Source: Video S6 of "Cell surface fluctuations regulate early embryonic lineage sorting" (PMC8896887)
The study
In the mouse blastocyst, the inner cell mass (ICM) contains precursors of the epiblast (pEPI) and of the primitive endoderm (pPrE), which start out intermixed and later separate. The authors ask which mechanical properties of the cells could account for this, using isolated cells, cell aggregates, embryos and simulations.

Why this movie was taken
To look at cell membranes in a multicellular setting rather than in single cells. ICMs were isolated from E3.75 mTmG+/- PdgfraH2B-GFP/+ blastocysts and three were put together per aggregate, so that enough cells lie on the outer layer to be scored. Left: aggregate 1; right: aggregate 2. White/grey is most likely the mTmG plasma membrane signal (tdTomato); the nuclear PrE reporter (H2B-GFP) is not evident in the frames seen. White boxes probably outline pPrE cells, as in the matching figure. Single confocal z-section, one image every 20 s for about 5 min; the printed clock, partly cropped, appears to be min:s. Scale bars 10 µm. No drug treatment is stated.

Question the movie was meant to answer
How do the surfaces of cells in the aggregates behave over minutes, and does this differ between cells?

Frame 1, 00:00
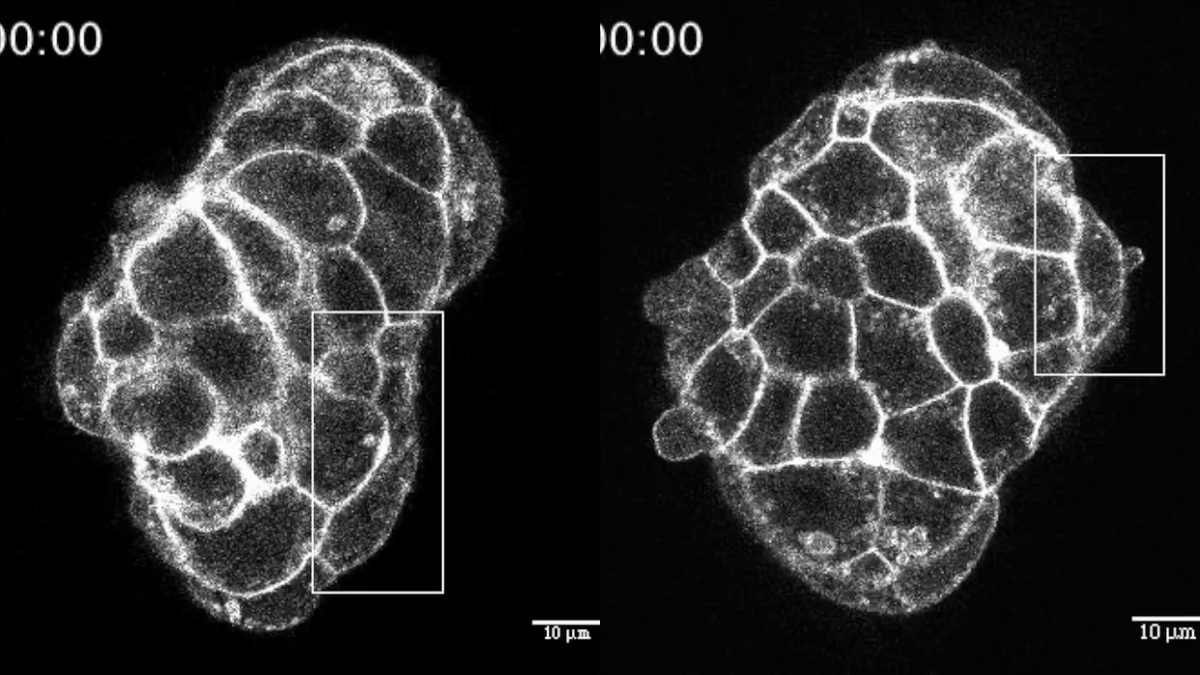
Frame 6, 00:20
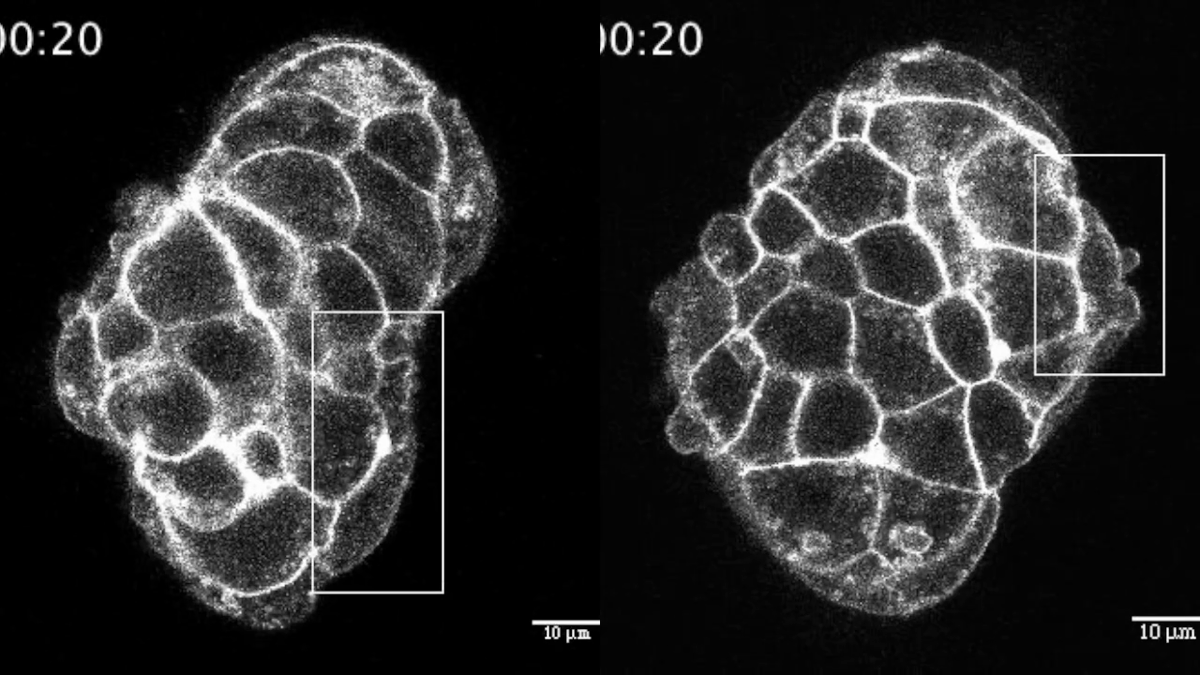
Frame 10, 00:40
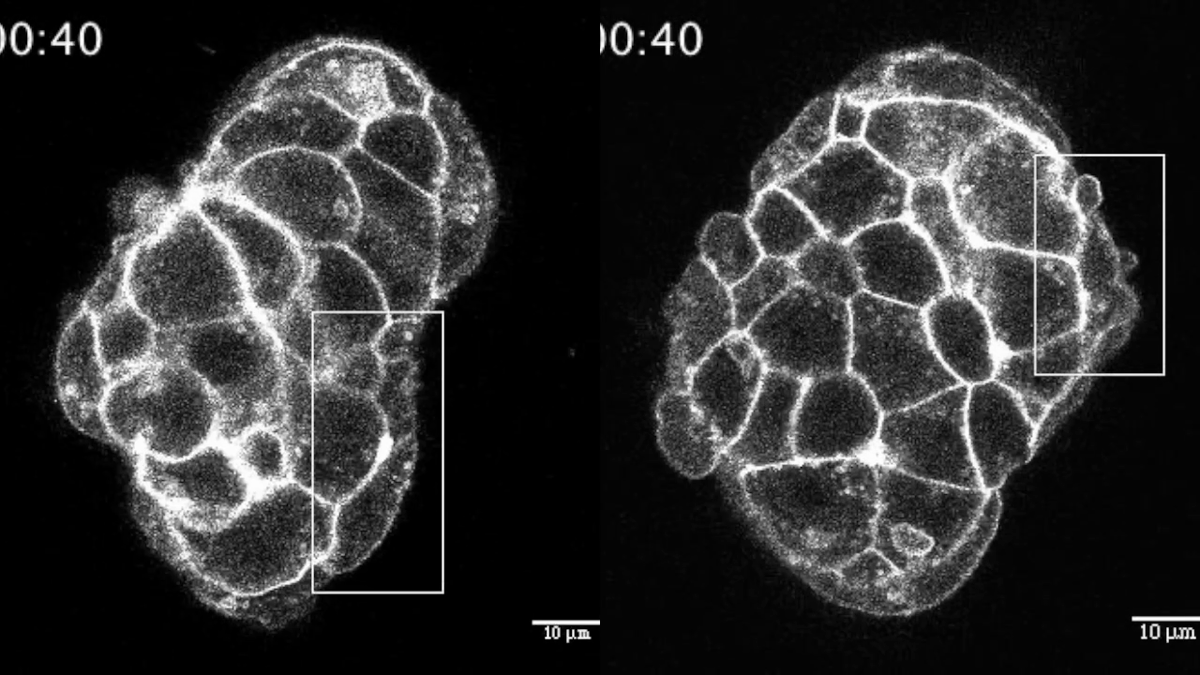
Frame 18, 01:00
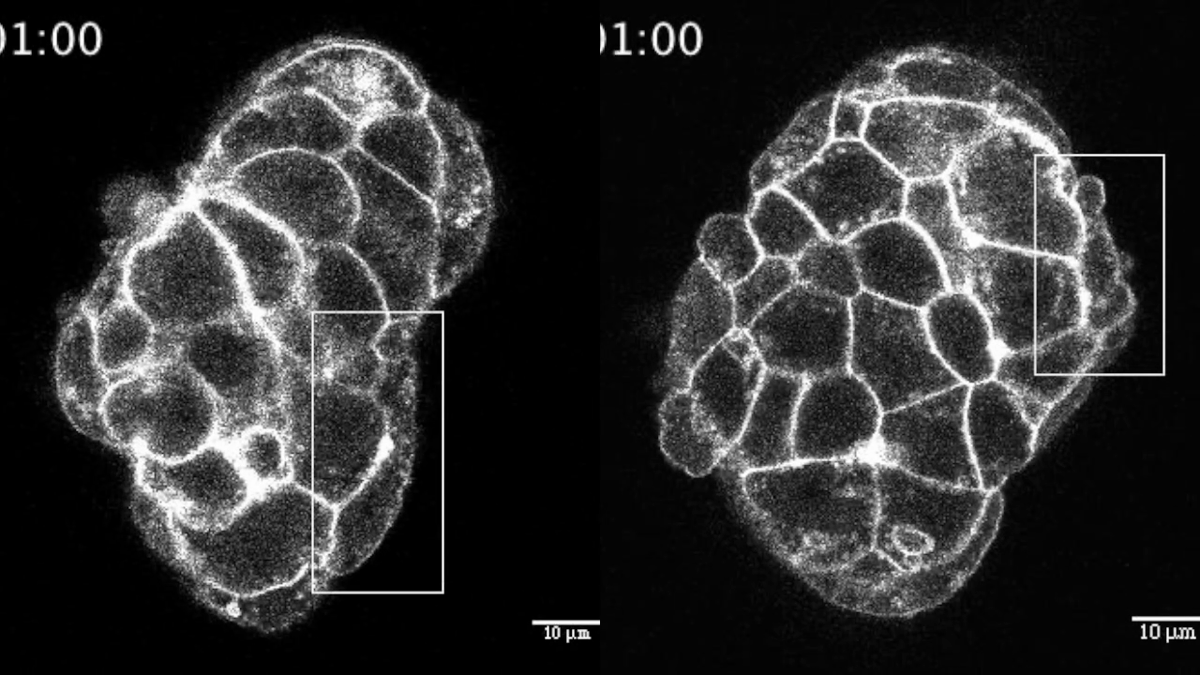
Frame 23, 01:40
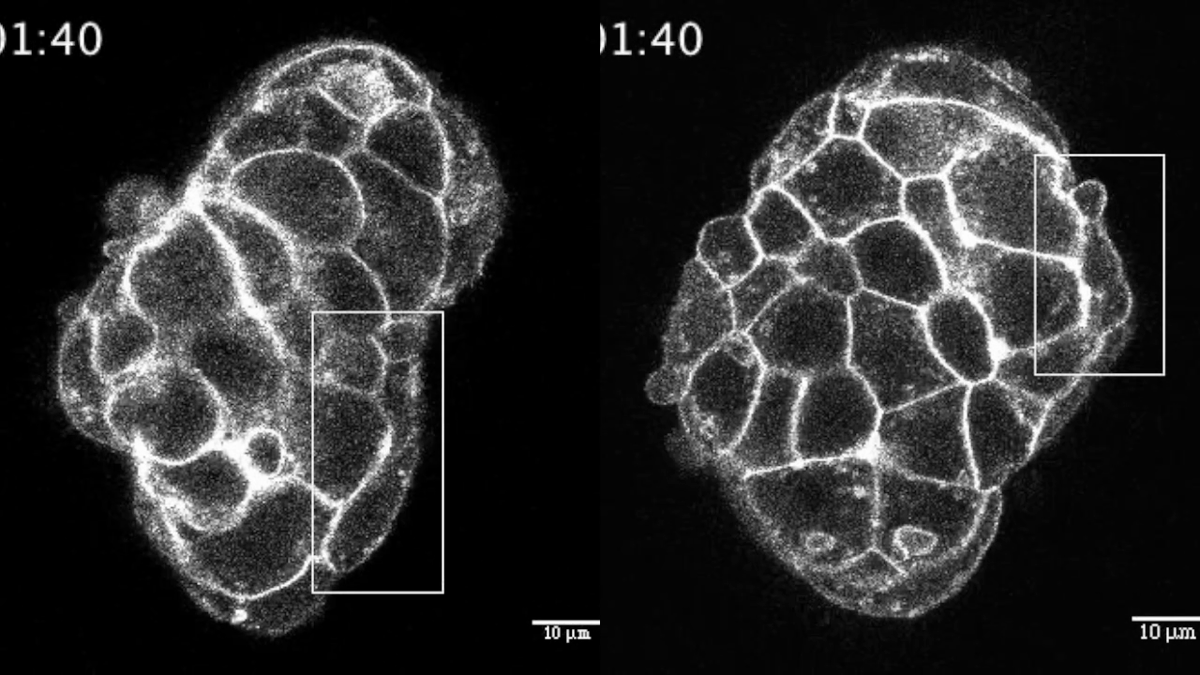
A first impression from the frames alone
Micrometre-sized membrane rings in a pair of adjacent cells, on both sides of their contact. Frames: ring profiles lie in both lower cells near the contact between them. The ring on one side is clear at 00:00, 01:40-02:20 and 03:20 but weak or absent at 00:40-01:20 and 03:40-04:40. The other persists longer and becomes angular or triangular at 01:20. No comparable pair is evident in the other cells. Inference: angular outlines argue against simple pressurised macropinosomes. The rings could be protrusions of a neighbour pushed into these cells and cut across, engulfed fragments, or internalised membrane. Mirror placement raises the possibility of sister cells sharing a recent event, which is speculative. Drift in focus probably explains part of the appearance and disappearance.

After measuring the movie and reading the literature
Large membrane-bound bodies in two endoderm-precursor cells
In one of two aggregates, two neighbouring cells that are probably future primitive endoderm each hold a membrane-outlined body a few micrometres wide, which could be a large endosome or lysosome, engulfed debris or a neighbour's protrusion; this movie cannot say which.

The tests that would identify these bodies cannot be run on this movie: there is one plane, one membrane colour, no organelle marker and no lineage. What follows is a real structure of uncertain identity in two adjacent cells, in one of two aggregates.

The 64 frames contain 15 different images. By eye, the right-hand cell shows a closed outline in 15 of 15, with an area of 10-17 um2, about 4 um across. The left-hand cell's ring is about 2.4-3 um, varies in clarity, and is lost in the last 4 images. Automatic scores are less kind: the right ring passes a 95th-percentile threshold in 12 of 15 images and the left in 3 of 15, and the scans also pick up junctions and drawn lines. Sideways drift is small. Drift in depth may explain the left ring's fading.

The right ring seems to have a history: several small rings at 00:00, one large ring by 00:20-00:40, a small ring or tail below it until about 01:40. That resembles vesicles joining, but its traced area shows no step at that time, and a plane moving through a lobed body would look alike.

The interior is two to three times brighter than the probable nuclear zone in 15 of 15 images. Whether it exceeds the cytoplasm depends on the comparison band. It does not look like sharply resolved clear fluid. The rim is brighter than the free surface, dimmer than the thick contact, and close to the shared two-cell contact. It cannot tell one membrane from two.

Both cells show the PrE reporter by eye in the Figure 3D still. Later in this lineage, visceral endoderm has large vacuoles, and E4.5 PrE concentrates a proton-pump subunit; E8.5 visceral endoderm has late endosomes of similar area that fuse in 20-50 s. A large endosome or lysosome is therefore my best guess, at about even odds. Engulfed debris is the main rival: blastocyst cells engulf dying neighbours, and these ICMs were isolated by immunosurgery. A neighbour's protrusion remains possible.

The sister-cell idea rests on position in one pair. Five other movies cannot test the finding. The source passages and figures I read do not report the rings, although Figure 3D contains them unmarked. What is left as new is small: such bodies in two probable pPrE cells at E3.75. A z-stack with mosaic membranes, dextran and LAMP1 would decide.

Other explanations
1. Engulfed debris (phagosomes), including trophectoderm remains after immunosurgery: about 27%. For: bright lumen, lobed or angular content; rim close to a two-membrane contact; immunosurgery was used; more than 20% of apoptotic cells in blastocysts are engulfed by neighbours. Against: no recognisable body in bright field at the figure's resolution; no death or nuclear label to test it.
2. A neighbour's protrusion or fold cut across: about 17%. For: cytoplasm-like lumen; the tail at 01:00-01:40 comes close to the contact corner; rim close to the shared contact; PrE cells make protrusions averaging 13.4 um. Against: a closed profile that stays put in 15/15 images, with no stalk seen in this plane; one plane cannot exclude a stalk above or below.
3. Grazed cell surface or focus artefact alone: about 6%. It could explain the left ring's fading (lost in the last 4 images), but hardly a sharp right ring in 15/15.
4. Sister cells sharing a recent event (a question about cause, not identity): n = 1 pair, no lineage data; the rings differ in size and history. Untested.

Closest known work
NEAREST, PMC11498936 (opened): huge late endosomes and lysosomes in E8.5 yolk-sac visceral endoderm; fusion in 20-50 s. Same: descendant tissue, similar size, minute scale. Differs: stage, and there identity is shown with markers. Left as new here: only the appearance of such large bodies in 2 probable pPrE cells at E3.75.
PMC8481250 (opened): large apical vacuoles in E5.5 visceral endoderm; V-ATPase c-subunit enriched in E4.5 PrE. Later stages.
PMC8085119 (opened): engulfment of apoptotic cells in both ICM and trophectoderm. Nearest paper for the main rival; if the bodies are debris, little is new.
PMC6912163 (opened): cytoplasmic vesicles, secreted at lumen formation, E3.0-E3.5; membrane-marker movies. Differs in stage and link to the cavity.
PMC11906357 (opened): PrE protrusions in mosaic mTmG embryos; supports the protrusion rival; no intracellular rings in the passages returned.
PMC6629654 (abstract only); PMC11542918 and PMC3009604 (abstracts only): visceral endoderm vacuoles, giant macropinocytosis-like vacuole, bleb-associated macropinocytosis.

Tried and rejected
Ring detectors as a null test: not specific; the left ring passes the 95th percentile in 3/15 images only. Rim brightness as a test of one versus two membranes: undecided, since it lies between free surface and thick contact and close to the shared contact. Lumen brightness as a test of fluid: no fluid vacuole in the field to calibrate blur, and brighter-than-cytoplasm holds in 15/15 or 4/15 images depending on the band. Bleb lumen was 60 at 00:00, one value, in dark surroundings. Area step as a test of fusion: none seen. Mirror position as evidence of sisters: one pair only, rings differ. My earlier statement that the rim leans to a single membrane is withdrawn.

